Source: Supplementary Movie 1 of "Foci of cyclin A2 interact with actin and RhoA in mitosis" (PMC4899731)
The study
The authors image the cell-cycle regulator cyclin A2 in dividing human cells. They had earlier reported that some of it gathers in small bright foci during mitosis; here they follow these foci and test what cyclin A2 associates with.

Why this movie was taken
It is an example of the time-lapse recordings used for tracking foci. One live MCF-7 (human breast cancer) cell was synchronised at G1/S by a single thymidine block, microinjected with a plasmid encoding cyclin A2 fused to EGFP, and filmed in mitosis 14 h after release. The single greyscale panel shows EGFP signal, collected by two-photon excitation on a FLIM (photon-counting) detector; brighter means more photons. There is no DNA or membrane marker. Each frame is a 20 s acquisition followed by a 20 s pause, so about 40 s per frame; 14 frames, about 9 min. Frames in this series were aligned by rigid-body registration. No clock or scale bar; mitotic cells are about 18 µm across. The tracking covered prometaphase to metaphase; the exact stage of this cell is not stated.

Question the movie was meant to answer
Where are cyclin A2-EGFP foci in the mitotic cell, and how, if at all, do they move over time?

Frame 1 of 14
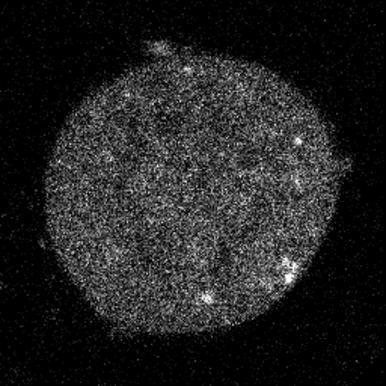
This mitotic MCF-7 cell holds most of its cyclin A2-EGFP as a dispersed pool, with a small fraction gathered into foci near its edge. In other work, cyclin A2 activates CDK2 in S phase and CDK1 and CDK2 on the way into mitosis. It is largely nuclear in interphase, mixes with the cytoplasm when the nuclear envelope breaks down, and is degraded by the proteasome from prometaphase, once APC/C-Cdc20 marks it with ubiquitin.

The cell is round, with a few small projections that are probably blebs or remnants of adhesion, and the fusion protein fills it with no sharp nuclear boundary, consistent with an open mitosis. Slightly dimmer inner patches could be chromosomes excluding the protein, but without a DNA marker I cannot stage the cell.

Several foci stand out: a bright cluster just beneath the cortex, two separate spots elsewhere in the outer cytoplasm, and fainter candidates. The centre has no comparable focus, so this distribution does not resemble a pair of spindle poles or a kinetochore array. Foci might sit on vesicles or cortical actin, or be aggregates of overexpressed protein. The coming frames test whether they stay anchored, diffuse or travel directionally; a focus may also leave the optical plane.

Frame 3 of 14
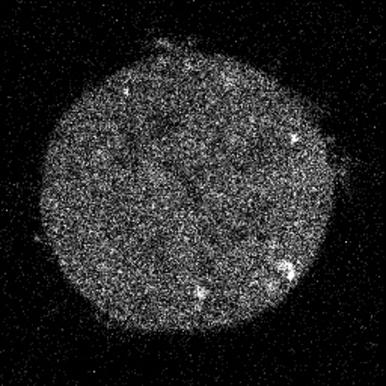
The larger cyclin A2 foci behave as lasting, nearly stationary assemblies over this interval of about 80 s. After allowing for a slight shift of the whole cell, the two separate spots and the subcortical cluster stay within a few tenths of a micrometre of where they began. Freely diffusing protein would cross the cell in seconds, and a small particle loose in the cytoplasm would probably wander a micrometre or more, so these foci are probably tethered or caged. Sustained motor-driven travel at typical speeds is also unlikely for them.

The cluster does rearrange: its separate spots draw into a compact arc, with a faint patch beside it, perhaps components shifting locally or tilting through the optical plane. One faint candidate near the cortex, away from the cluster, holds its place and becomes clearer, which supports a real focus; another, between the separate upper spot and the cluster, is lost. The dispersed pool shows no convincing loss, so degradation cannot be judged yet.

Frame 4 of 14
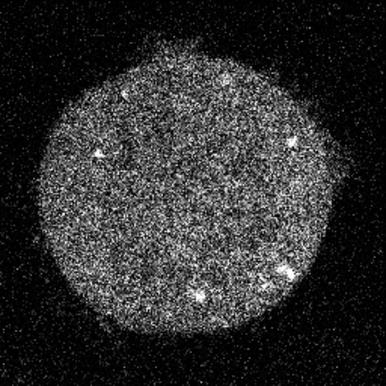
A cyclin A2 focus stands out again within 40 s, in the outer cytoplasm across the cell from the subcortical cluster. A focus was already distinct there at frame 2, about 0.5 µm away, before fading to a weak patch, so this is more likely the same assembly returning than a new one. All the established foci can still be accounted for, so none of them crossed the cell to reach this site. The focus probably moved a short way axially out of and back into the thin two-photon section, though local loss and regain of cyclin A2 is possible; a single plane cannot separate these.

The established foci remain held in place. The two separate spots and the faint cortical focus nearest the returning one shift by only 0.1 to 0.3 µm, little more than residual motion of the whole cell. Their contrast against the dispersed pool does not change enough to suggest that any of them gains or loses cyclin A2. The patch beside the cluster sharpens into a small spot about 0.3 µm away, hinting at looser local motion there. The dispersed pool shows no clear loss.

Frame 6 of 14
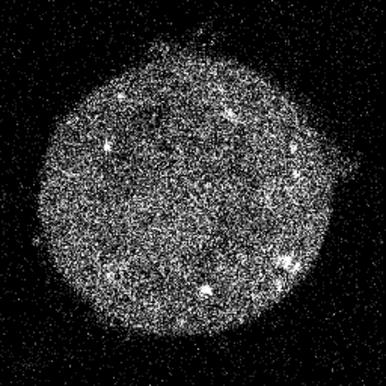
The cyclin A2 foci now move independently, so they are mobile over short distances rather than firmly fixed. The focus that returned last time shifts by roughly 0.9 µm in the first 40 s, then barely moves. The lower spot creeps a little over half a micrometre over the whole 80 s, the cluster shifts about as far along the cortex while its two brightest parts become easier to separate, and the small spot beside it moves nearly 1 µm along the nearby cortex. The upper spot and the cortical focus in the opposite half move much less and in other directions, so drift or rotation of the whole cell cannot explain these movements.

The displacements fit restricted wandering of vesicles or large assemblies in crowded cytoplasm, perhaps pushed by actin or cytoplasmic flow; in other metaphase cells, actin comet tails move mitochondria in brief, randomly directed bursts (PMC11076292). Brief motor-driven steps could be missed between acquisitions, but no focus shows a sustained run toward a shared destination.

Two more foci become distinct, one below the upper separate spot and one deeper in from the cortex. Neither can be linked securely to an earlier focus, so axial movement into the section is plausible. A projection on the cell edge nearest the upper spot, probably a bleb, reaches out to about 2 µm in frame 5 and contains dispersed cyclin A2. The dispersed pool shows no clear loss.

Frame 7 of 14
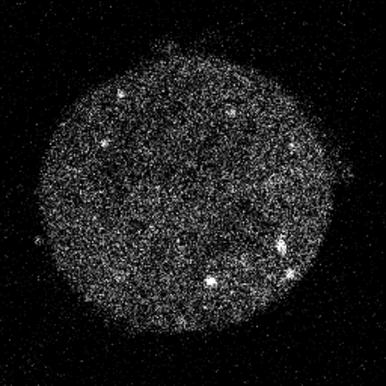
The subcortical cyclin A2 cluster separates, which suggests it holds at least two independently mobile assemblies rather than one rigid structure. Its brightest part moves about 1 µm, mostly along the nearby cortex and slightly inward, while another focus remains close to the cell edge. The gap between the two widens from about 0.8 to 1.8 µm. The outer focus could be the cluster's former partner or the small cortical spot, so its path is uncertain.

The lower separate spot moves about 0.6 µm inward, whereas the foci in the opposite half shift by only 0.1 to 0.25 µm, little more than residual cell drift. Forces therefore appear to be local: actin, flow or brief motor transport are all possible. One step cannot establish directed travel.

Of the two recently distinct foci, the deeper one persists, but the one below the upper spot is lost, probably by leaving the section. The dispersed pool looks dimmer, but so does the background outside the cell, so this is not evidence of degradation.

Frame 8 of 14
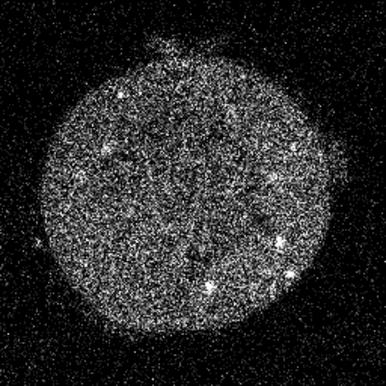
The subcortical cluster stops separating, which fits restricted, intermittent wandering better than sustained motor-driven transport. The brightest part of the former cluster, after its jump of about 1 µm, moves only 0.2 µm further, while its neighbour holds at the cortex; their gap is now about 2 µm, so the separation persists. The lower separate spot partly reverses, going about 0.35 µm back toward the cortex after its inward step. A caged vesicle or large assembly, nudged by local cytoplasmic or actin forces, would behave this way.

In the opposite half, the cyclin A2 focus nearer the cortex barely moves, whereas the inner one shifts about 0.4 µm and becomes more diffuse. The upper separate spot nearly merges into the dispersed pool, and the recent deeper focus fades too. Every focus I can follow loses contrast in this frame as the pool and the background outside the cell brighten, so these fadings need not mean that any focus released cyclin A2 or left the section, though either could add to them. The same shared brightening means that neither synthesis nor degradation of the pool can be inferred.

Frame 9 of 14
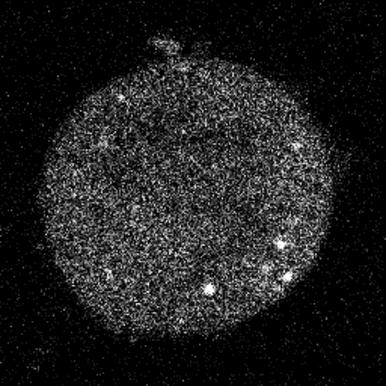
Most cyclin A2 foci enter a quiet phase, which supports intermittent movement. The two foci from the former cluster, the lower separate spot, the upper separate spot and the cortical focus in the opposite half all shift by no more than about 0.3 µm, much of it probably residual whole-cell drift. The former cluster's gap stays near 2 µm: its members neither rejoin nor keep separating, as might be expected if a motor were still hauling one away. The diffuse inner focus in the opposite half is the exception, with a centre about 0.4 to 0.5 µm from its last position, though its spread makes that uncertain.

The upper separate spot is distinct again at nearly the same place, so its near-disappearance 40 s earlier was not a loss of the assembly. The lower spot also looks brighter and rounder, but most foci gain contrast in this frame as the dispersed pool and outside background dim, so recruitment of cyclin A2 is not shown. A fainter focus becomes distinct 1.4 to 1.8 µm from the former cluster's members, without a secure earlier link. Background outside the cell dims with the pool, so degradation remains unproven.

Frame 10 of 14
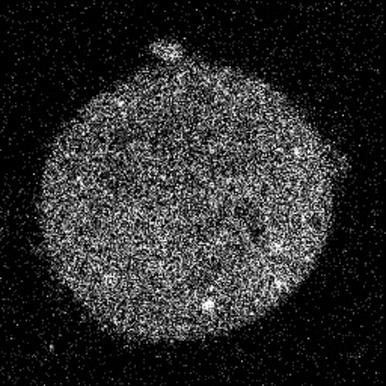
The cyclin A2 foci stir again after the quiet interval. The lower separate spot moves about 1 µm toward the cortex; nearly 0.4 µm of this is residual drift shared by the cell outline and other foci, leaving about 0.6 µm of its own motion. It has now gone inward, partly back, paused, then outward, which suits a vesicle or large assembly intermittently pushed within crowded cytoplasm. A brief motor-driven step remains possible.

Both members of the former cluster lose contrast against the dispersed pool, the fainter focus beside them disappears, and the inner focus in the opposite half can no longer be found. The lower spot, upper spot and cortical focus lose contrast as well, while pool and outside background brighten, so much of this fading is shared by the whole frame; axial movement or dispersal of cyclin A2 could add to it for the foci that vanish. The inner member barely moves; the cortical one may have slid about 0.4 to 0.5 µm along the edge, or been replaced by a neighbouring patch.

The upper separate spot persists, dimmer, and moves with the cell outline. Pool and outside background brighten together, so this is no evidence of synthesis.

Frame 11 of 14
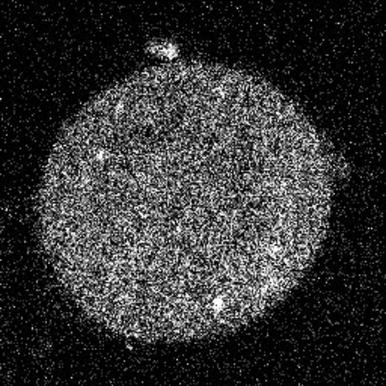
The best-followed cyclin A2 focus changes direction again, which strengthens the case for restricted wandering over steady transport. After its outward step, the lower separate spot slides about 0.7 µm parallel to the nearby cortex, toward the former cluster. The cell outline hardly shifts, so most of this motion is the focus's own. It stays compact and bright, as expected of a lasting assembly or vesicle pushed by local actin or flow, although a short motor step remains possible.

The former cluster's inner member shifts only about 0.2 µm, while its cortical partner spreads into a diffuse patch, perhaps through defocus or loosening of its contents.

In the opposite half, the cortical focus shifts only about 0.3 µm but blurs, and a focus becomes distinct deeper in the cytoplasm. It could be the faded inner focus returning to the section or a new arrival. The upper separate spot is not distinguishable. Pool and outside background are at their brightest here, which lowers the contrast of weak foci, so the blurred ones need not be dissolving. The dispersed pool shows no clear loss.

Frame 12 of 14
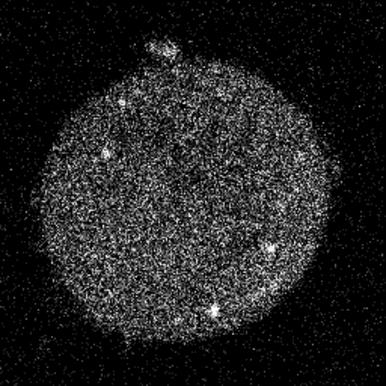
Most cyclin A2 foci keep making small, unrelated moves, as expected of restricted wandering. The lower separate spot goes about 0.5 µm, partly back away from the former cluster and toward the cortex, undoing some of its last slide. The two foci in the opposite half each shift about 0.35 to 0.4 µm in other directions, the cortical one along the nearby edge and the deeper one slightly inward. Whole-cell drift cannot explain such different headings, and the foci show no shared destination.

The former cluster's inner member behaves a little differently. It moves only about 0.25 µm, but the step again leads away from the cortex, adding to about 0.5 µm over the last 120 s, so a slow local flow or weak directed pull is possible there. Its cortical partner stays a diffuse patch. The cortical focus and the inner member look compact again, but all the sharp foci gain contrast as the pool and outside background dim, so this need not be a change in the assemblies themselves; they were evidently not dissolved. The deeper focus lasts a second frame, which supports a real assembly, though its link to the faded inner focus is unproven. A weak spot is again present near the site of the upper separate spot. Because pool and background dim together, degradation cannot be inferred.

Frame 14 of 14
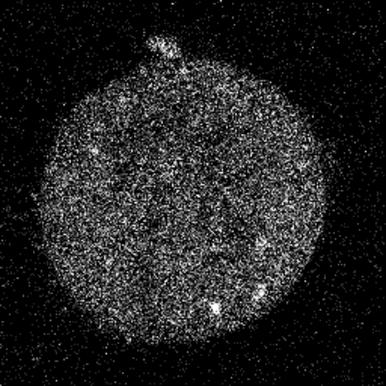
The cyclin A2 foci end the movie as lasting assemblies that move locally without a shared destination. The lower separate spot now pauses, shifting only about 0.2 µm over 80 s. In the opposite half, the deeper focus moves roughly 0.7 µm toward the cortex, mostly in the second 40 s, while its cortical neighbour fades to a weak patch.

The former cluster's inner member creeps another 0.5 to 0.6 µm inward in two similar steps and becomes diffuse, so its slow inward drift since frame 9 has not reversed. At the cortical partner's side the opposite happens: in frame 13 a compact focus replaces the diffuse patch, about 0.9 µm further along the cortex, then brightens in place. The partner may have slid there, or its patch may have faded while another focus entered the section. The two signals now lie about 3 µm apart.

Restricted motion of vesicles or large assemblies fits most foci, but the inner member's persistence leaves slow flow or weak directed transport open. The bleb near the upper spot, extended in frame 5, is no longer visible, while a bright projection elsewhere on the edge remains. The foci never gather at two poles or a plate, and this movie cannot settle whether cyclin A2 is being degraded.

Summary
In other work, cyclin A2 activates CDK1 and CDK2 on the way into mitosis and is degraded from prometaphase (PMC6712056). In this rounded MCF-7 cell, most cyclin A2-EGFP stays dispersed, with a small fraction in foci in the outer cytoplasm. Over the first 80 s the main foci move no more than about 0.4 µm. By 200 s (frame 6) they move independently, and by 240 s the subcortical cluster has separated into at least two foci. Quieter intervals alternate with steps of up to about 1 µm. The lower spot goes inward, outward and sideways, ending at 520 s only about 0.9 µm from its start. The cluster's inner member moves more persistently inward, about 2 µm between 200 and 520 s. If the signal at the cortex is one object throughout, its partner slides a similar distance along the edge from 240 s on, but that identity is uncertain. Other foci appear, blur or vanish, some probably by crossing the thin optical section. Much of the blurring is shared by all foci, because their contrast falls whenever the displayed pool brightens. Vesicles or large assemblies, nudged by actin or cytoplasmic flow, would behave this way; in other metaphase cells, actin comet tails drive brief, randomly directed movements of mitochondria (PMC11076292). The dispersed pool's brightness fluctuates with the outside background, so degradation cannot be judged.

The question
The clear foci lie within about 3 µm of the cell edge, some just beneath the cortex; none marks two spindle poles or a plate. They move locally, intermittently and mostly in unrelated directions. The movie answers the question partly. Frame 1 shows their distribution, frames 6 to 8 the separation and partial reversal, and frames 10 to 12 the lower spot's changes of heading. The lower spot fits restricted wandering: its mean squared displacement rises to about 1 µm² by 240 s and then levels off. The cortical focus in the opposite half is confined more tightly, to about 0.1 µm². The inner member's displacement keeps growing, which leaves slow flow or weak directional transport open. These are single short tracks: one plane, 40 s sampling, residual cell drift and uncertain identities prevent reliable motion statistics. Without DNA, membrane or actin markers, neither the stage nor the foci's attachment is known.

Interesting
First, the subcortical cluster separates by frame 7 and signals at the positions of its members lie about 3 µm apart at the end. Separation of the bright signals is fairly certain; division of one assembly is not, because neighbours may simply have been resolved. Fast 3D imaging with vesicle and actin markers, plus acute actin or microtubule disruption, would test this.

Second, bright foci avoid the central cytoplasm in this plane, and an inner, off-centre zone holds about a fifth less dispersed cyclin A2 throughout. The spindle and chromosomes may exclude large assemblies and some of the pool, or the cortex may retain the foci. I am moderately sure of the pattern but unsure of the cause; DNA and tubulin labels in full stacks, with endogenously tagged cyclin A2, would help and would control for overexpression.

Third, two projections on the cell edge change over time. One is visible in frames 1 and 2, weak in frames 3 to 8, and bright and sharply set off from frame 9 to the end. The other, near the upper spot, extends to about 2 µm in frame 5 and is gone by frames 13 and 14. They could be blebs filling and retracting, a detaching fragment or changes of focus; confidence is low. Membrane and inert cytoplasmic markers would distinguish these.

